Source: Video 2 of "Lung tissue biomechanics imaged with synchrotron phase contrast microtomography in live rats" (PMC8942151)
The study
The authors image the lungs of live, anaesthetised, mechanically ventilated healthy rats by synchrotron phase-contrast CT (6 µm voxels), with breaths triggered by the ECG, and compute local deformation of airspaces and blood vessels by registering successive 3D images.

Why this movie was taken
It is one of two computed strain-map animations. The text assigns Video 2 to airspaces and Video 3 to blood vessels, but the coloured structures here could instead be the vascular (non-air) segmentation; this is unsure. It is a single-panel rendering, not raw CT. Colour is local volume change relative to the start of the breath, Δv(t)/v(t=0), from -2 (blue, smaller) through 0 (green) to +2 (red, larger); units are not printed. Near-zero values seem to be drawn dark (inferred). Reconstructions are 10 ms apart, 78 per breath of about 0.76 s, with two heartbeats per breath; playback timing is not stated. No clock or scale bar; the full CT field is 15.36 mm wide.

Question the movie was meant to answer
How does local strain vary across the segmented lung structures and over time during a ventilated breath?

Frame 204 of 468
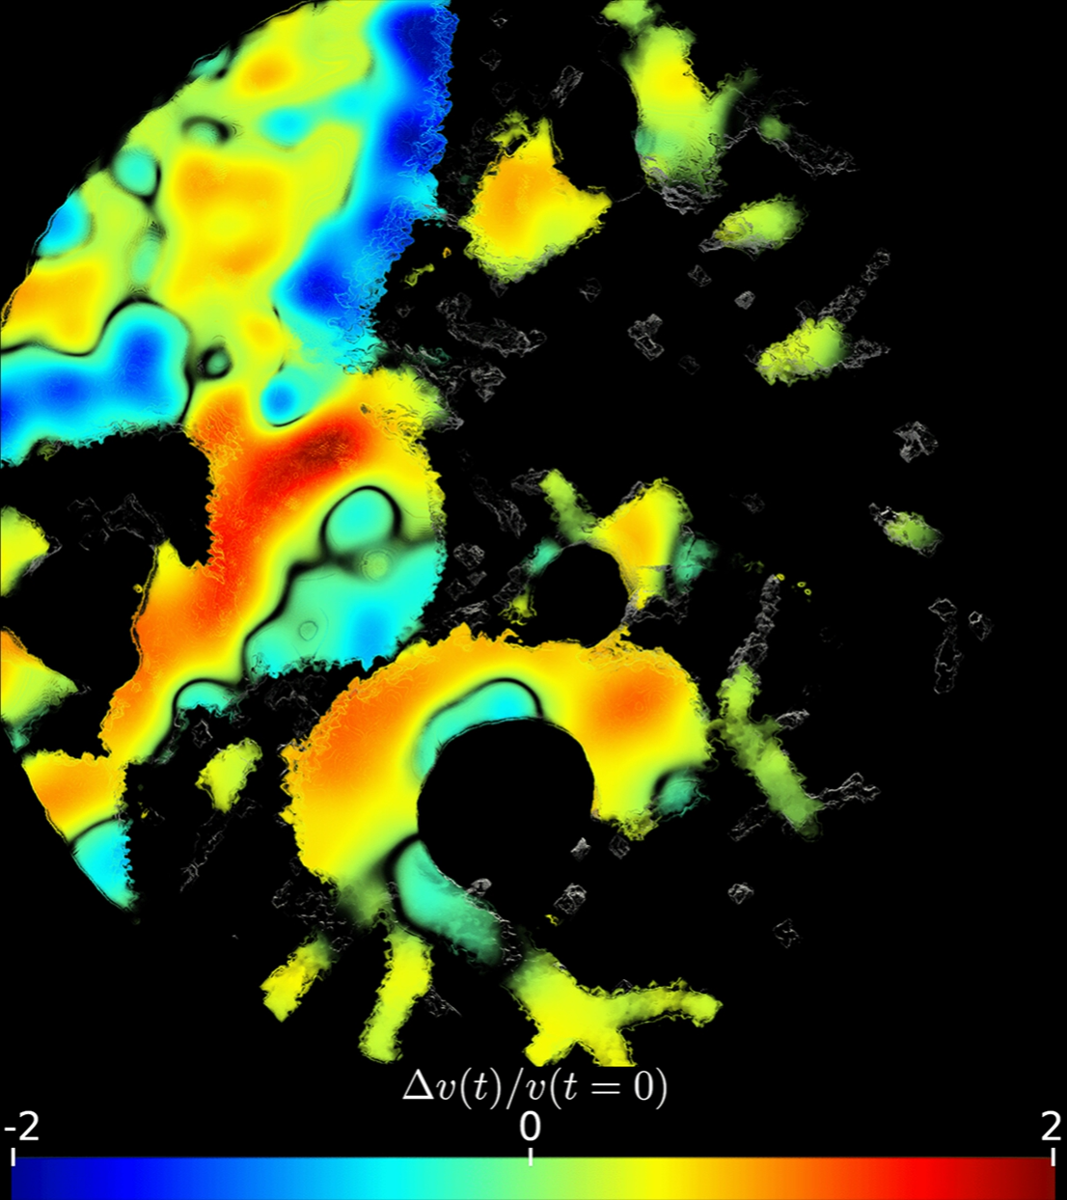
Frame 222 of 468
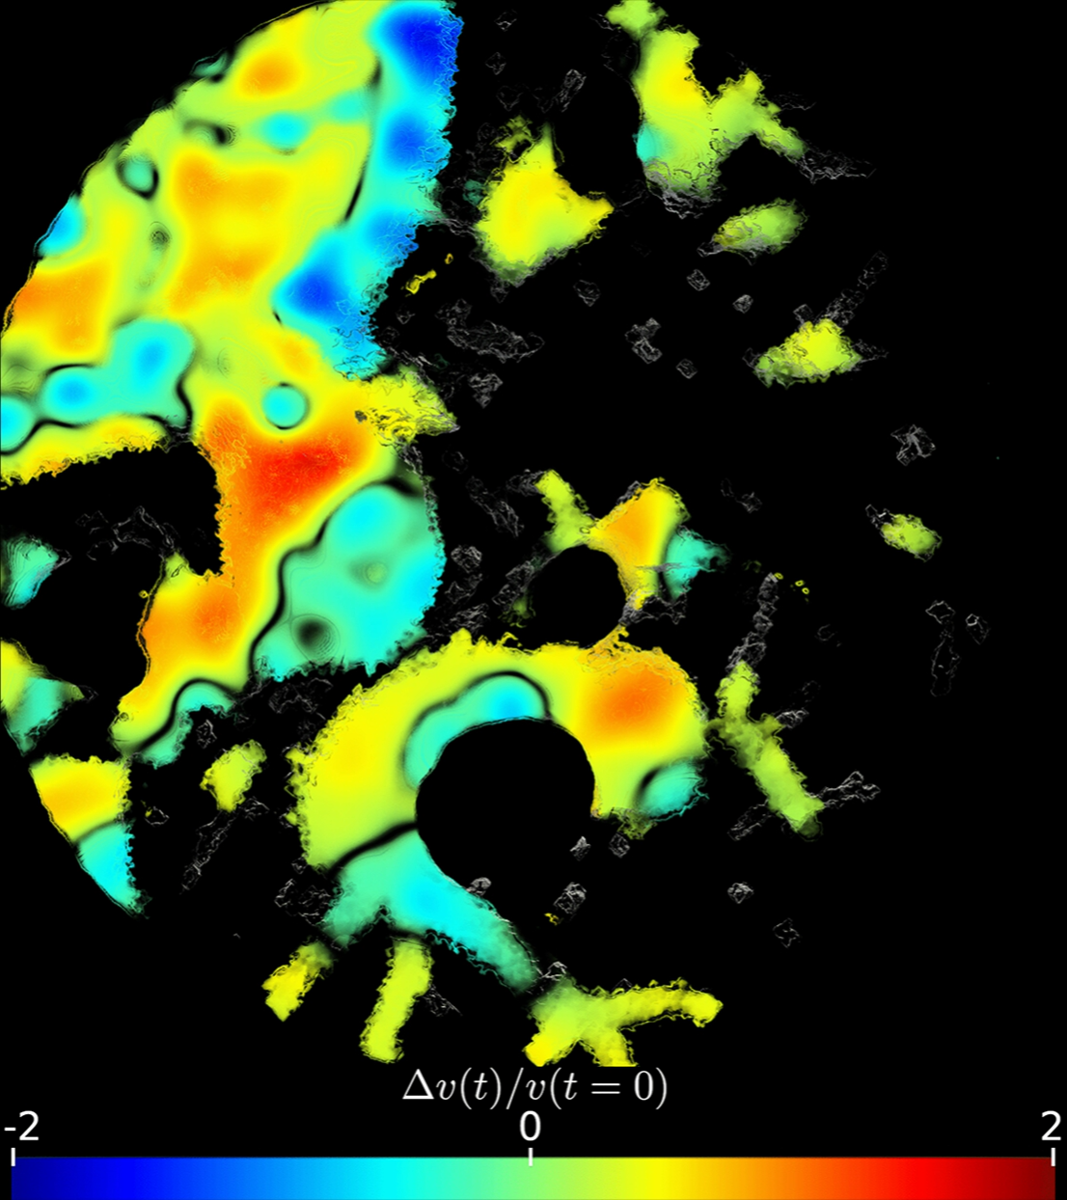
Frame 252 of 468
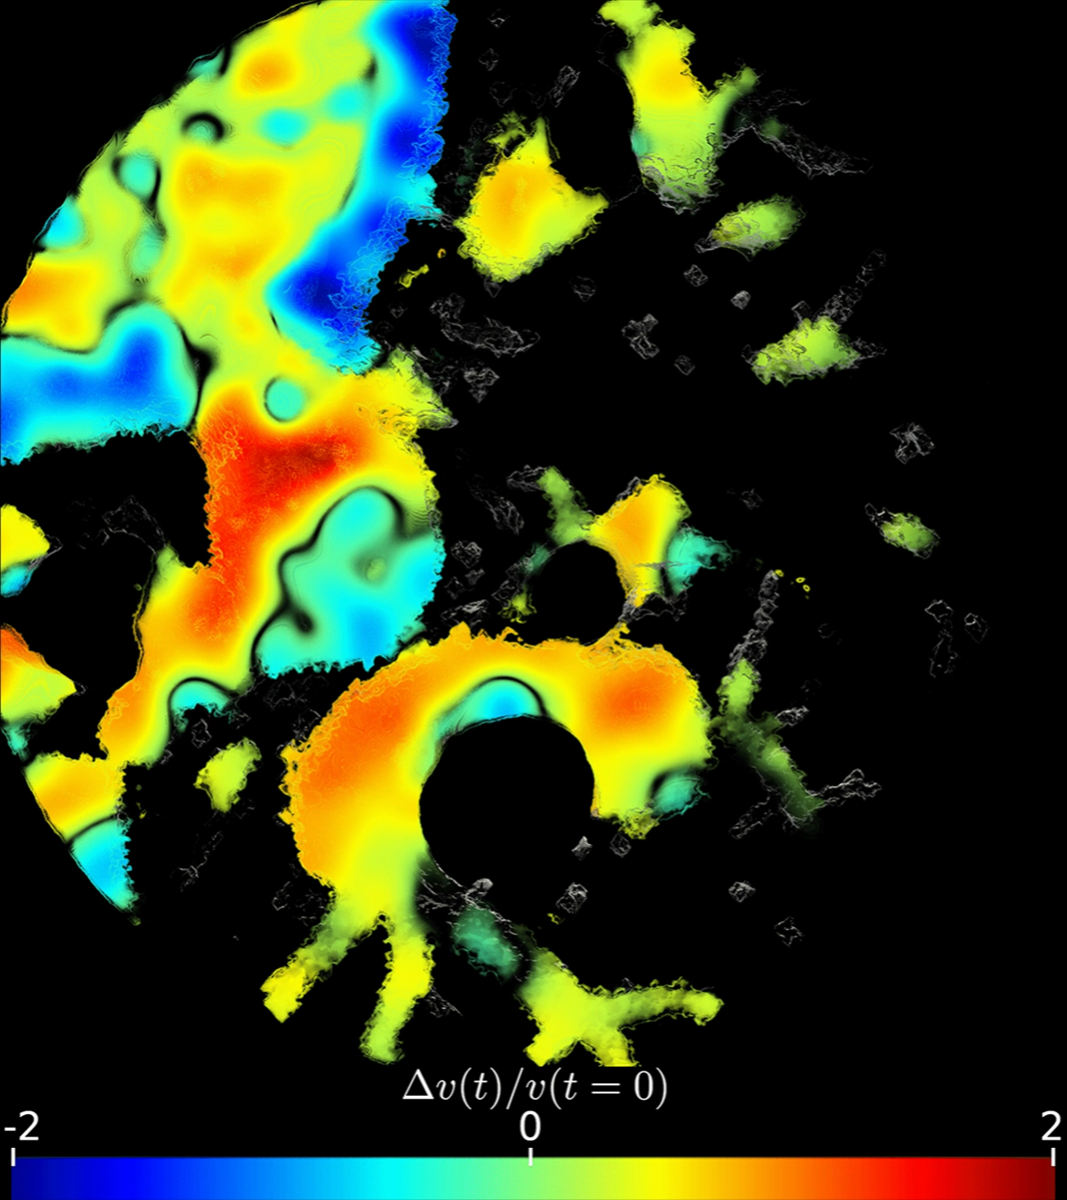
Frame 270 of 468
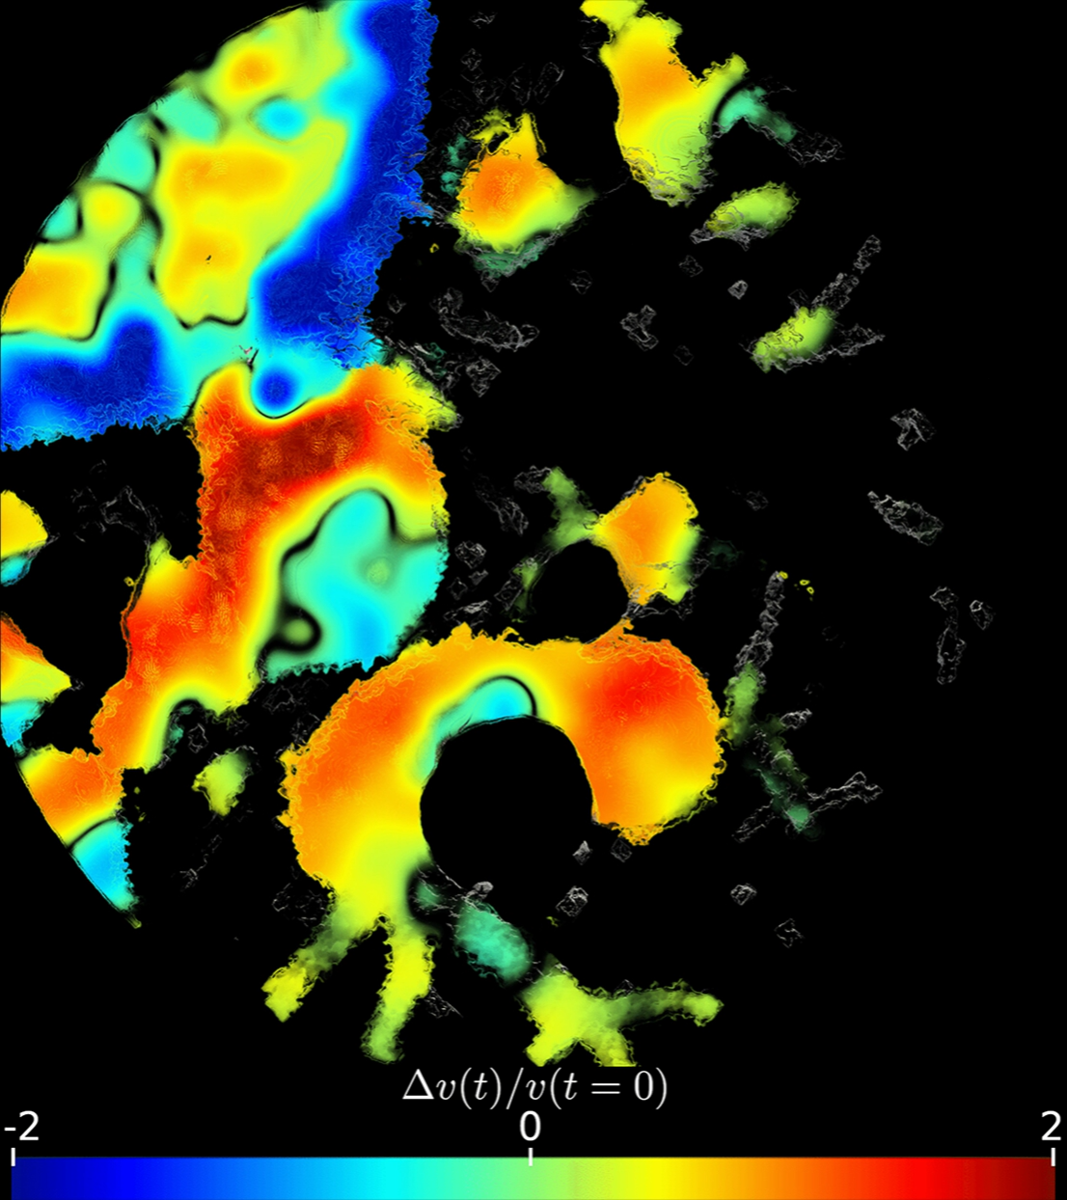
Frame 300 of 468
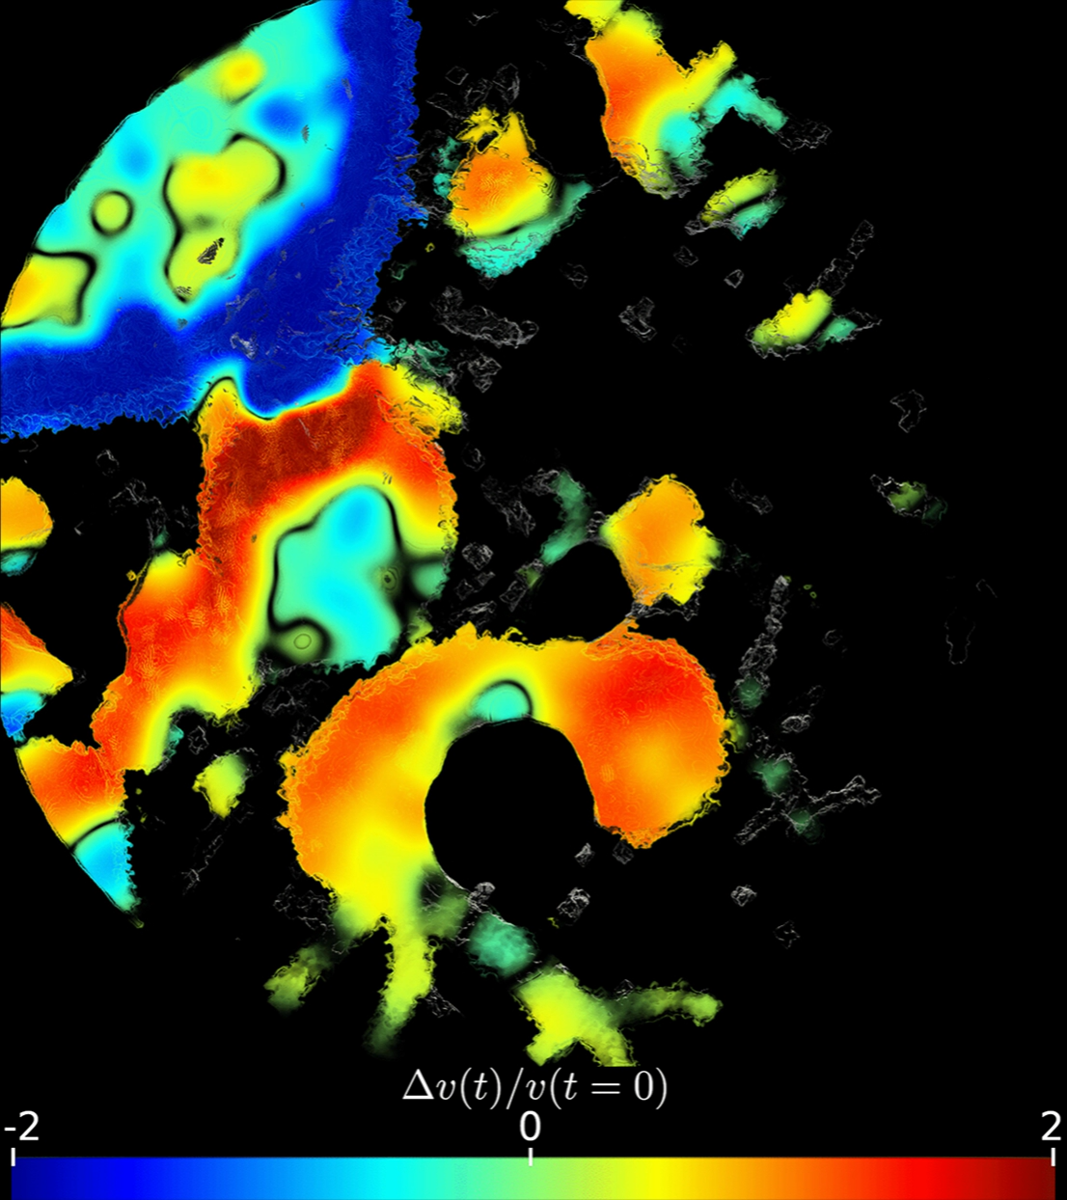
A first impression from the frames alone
A venous-type vessel dips and jumps back before the arterial-type arm swells, in both late diastoles. Seen: the heart-side arm and its base lose gain by frame 222, are back in gain by 238-252, and only then does the far arm brighten strongly (264). At the end of the breath the arm and base cross into loss (438-448) and part swings back to gain by 462, while the far arm still declines. Known (PMC8773798, cited in the notes): rat pulmonary veins carry cardiac muscle sleeves. Inference: the vein may contract with the atrium and refill as it relaxes, so intrapulmonary vein wall would act as a small pump. Passive back-pressure, or squeeze by the filled heart, could look the same. The dip coincides with gain in downstream branches at frames 204-222, which suits blood pushed backward.

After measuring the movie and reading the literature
Lung vein narrows briefly before each heartbeat
In one live rat, a large vein-like vessel beside a lung airway shrank by about 12–17% in cross-section for a few hundredths of a second late in both filling phases recorded, and refilled before the neighbouring artery swelled; what narrows it is not settled.

The tests that would settle the cause, pressure, ECG, contrast, pacing and histology, cannot be run here, and the one mechanical test that could be run came out partly against the reader's preferred cause.

Two vessels wrap the large bronchus. The reader claimed that the heart-side one briefly shrinks and refills before the other swells, in both late diastoles. That is seen, in 2 of 2 beats of one rat. On the strain map the arm drops from 0.76 to 0.23 in 40 ms and recovers in another 40 ms. The paper's CT movie, filed as Video 3, allows a direct test: lumen area falls 12-14% and recovers, then falls about 16% at the end of the breath. The colour scale exaggerates the size. The two falls are 377 ms apart and the two arterial rises 381 ms apart, one heartbeat each. The artery shows a weaker extra fall of its own, so the dip is not strictly confined to one arm.

The far arm is labelled as artery and carries the arterial pulse. The other arm behaves as a vein. Breaths are started on an R wave, which puts the dip about 45 ms before the next R, where atrial systole belongs. Vessel identity and atrial timing are inferences, though good ones.

Why it narrows is untested. Raised atrial pressure alone would widen a passive vein. Rodent pulmonary veins carry cardiac muscle into the lung, and the left vein wall moves in more than the lung beside it, which suits active contraction. But the neighbouring large vessel moves toward the vein in both dips, and the vein narrows mainly on its heart-facing and medial sides; its lower wall hardly moves in the first dip and moves outward in the second. A push from the heart side is therefore nearly as likely, and medial lung also moves through the plane, so axial stretch stays open. I put contraction at about 0.35. 'Pump' goes beyond the evidence, since no flow was measured.

The claim that downstream branches gain during the dip is mostly wrong: one branch swells for about 20 ms, mainly before it, then falls.

The source paper neither plots this arm nor mentions veins. Gated CT in cats found vein mouths narrowest at end-diastole. What is left as new is a time-resolved dip and rebound within a living rat's lung. The raw scans of the other two rats, measured in 3D, would test it.

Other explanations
Push or translation from the filling heart or the neighbouring large vessel (0.30). For: that vessel's edge moves toward the vein in both dips, in step with the narrowing, and the vein narrows mainly on its heart-facing and medial sides. Against: the left wall moves more than the lung beside it; gaps on the four rays narrow (1), stay about the same (2) or widen (1).

Axial stretch as the atrium shortens (0.22). For: medial lung shifts and changes texture during the dip, with patch correlation down to 0.5, so tissue moves through the plane. Against: the 3D map also shows loss; lung just below the base keeps correlation 0.96-0.99 with at most 3 px of motion.

Passive run-off into the atrium (0.08). It can explain the early-diastolic fall; it does not readily explain a 37 ms dip that refills before the artery rises.

Registration, slice or gating artefact (0.05). Against: direct area agrees at three thresholds, bronchus area changes 0.5%, same phase of both beats. For: the single CT plane cannot exclude some through-plane contribution.

Back-pressure alone has the wrong sign for the arm; it may explain the brief branch swelling.

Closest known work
Nearest: PMC9552931 (opened), ECG-gated CT of cat pulmonary vein ostia, widest at end-systole and narrowest at end-diastole, said to match humans. Same: a vein minimum near end-diastole. Left as new: the dip and rebound resolved at 10 ms in a large vein within a rat lung, timed against the adjacent artery. Cause is not new knowledge, since it is untested.

PMC8773798 (opened): review; adult rodents keep cardiac muscle along their pulmonary veins into the lung interior, and sinus-rhythm action potentials run along the vein. Cites Brunton and Fayrer 1877 on independent pulsation of pulmonary veins (original not read). Differs: electrical and ex vivo, no calibre.

PMC7096464 (abstract only): excitation spreads along rat pulmonary veins ex vivo.

PMC9853837 (opened in part): 1883 note on systemic venous pulses. Different vessel.

PMC3474072, human gated CT: not in the open collection.

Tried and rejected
My first draft said tissue converges on the vein from all sides and that this argues against a push. Measuring the walls directly narrowed that: in the first dip the lower wall barely moves, in the second it moves outward, and the neighbouring vessel moves toward the vein in both. I also first quoted the largest wall shift (16 px at one angle); sector medians range from 0 to 17.5 px. Optical flow on the CT was unreliable in the medial lung. Other vessels: some medial structures dip, the top pieces do not follow, and lateral small-vessel regions were empty or too small to judge. Branch width was not measured on CT because branches leave the plane during inflation. Ten searches of open titles and abstracts found no in-vivo rodent measurement of intrapulmonary vein calibre through the beat.

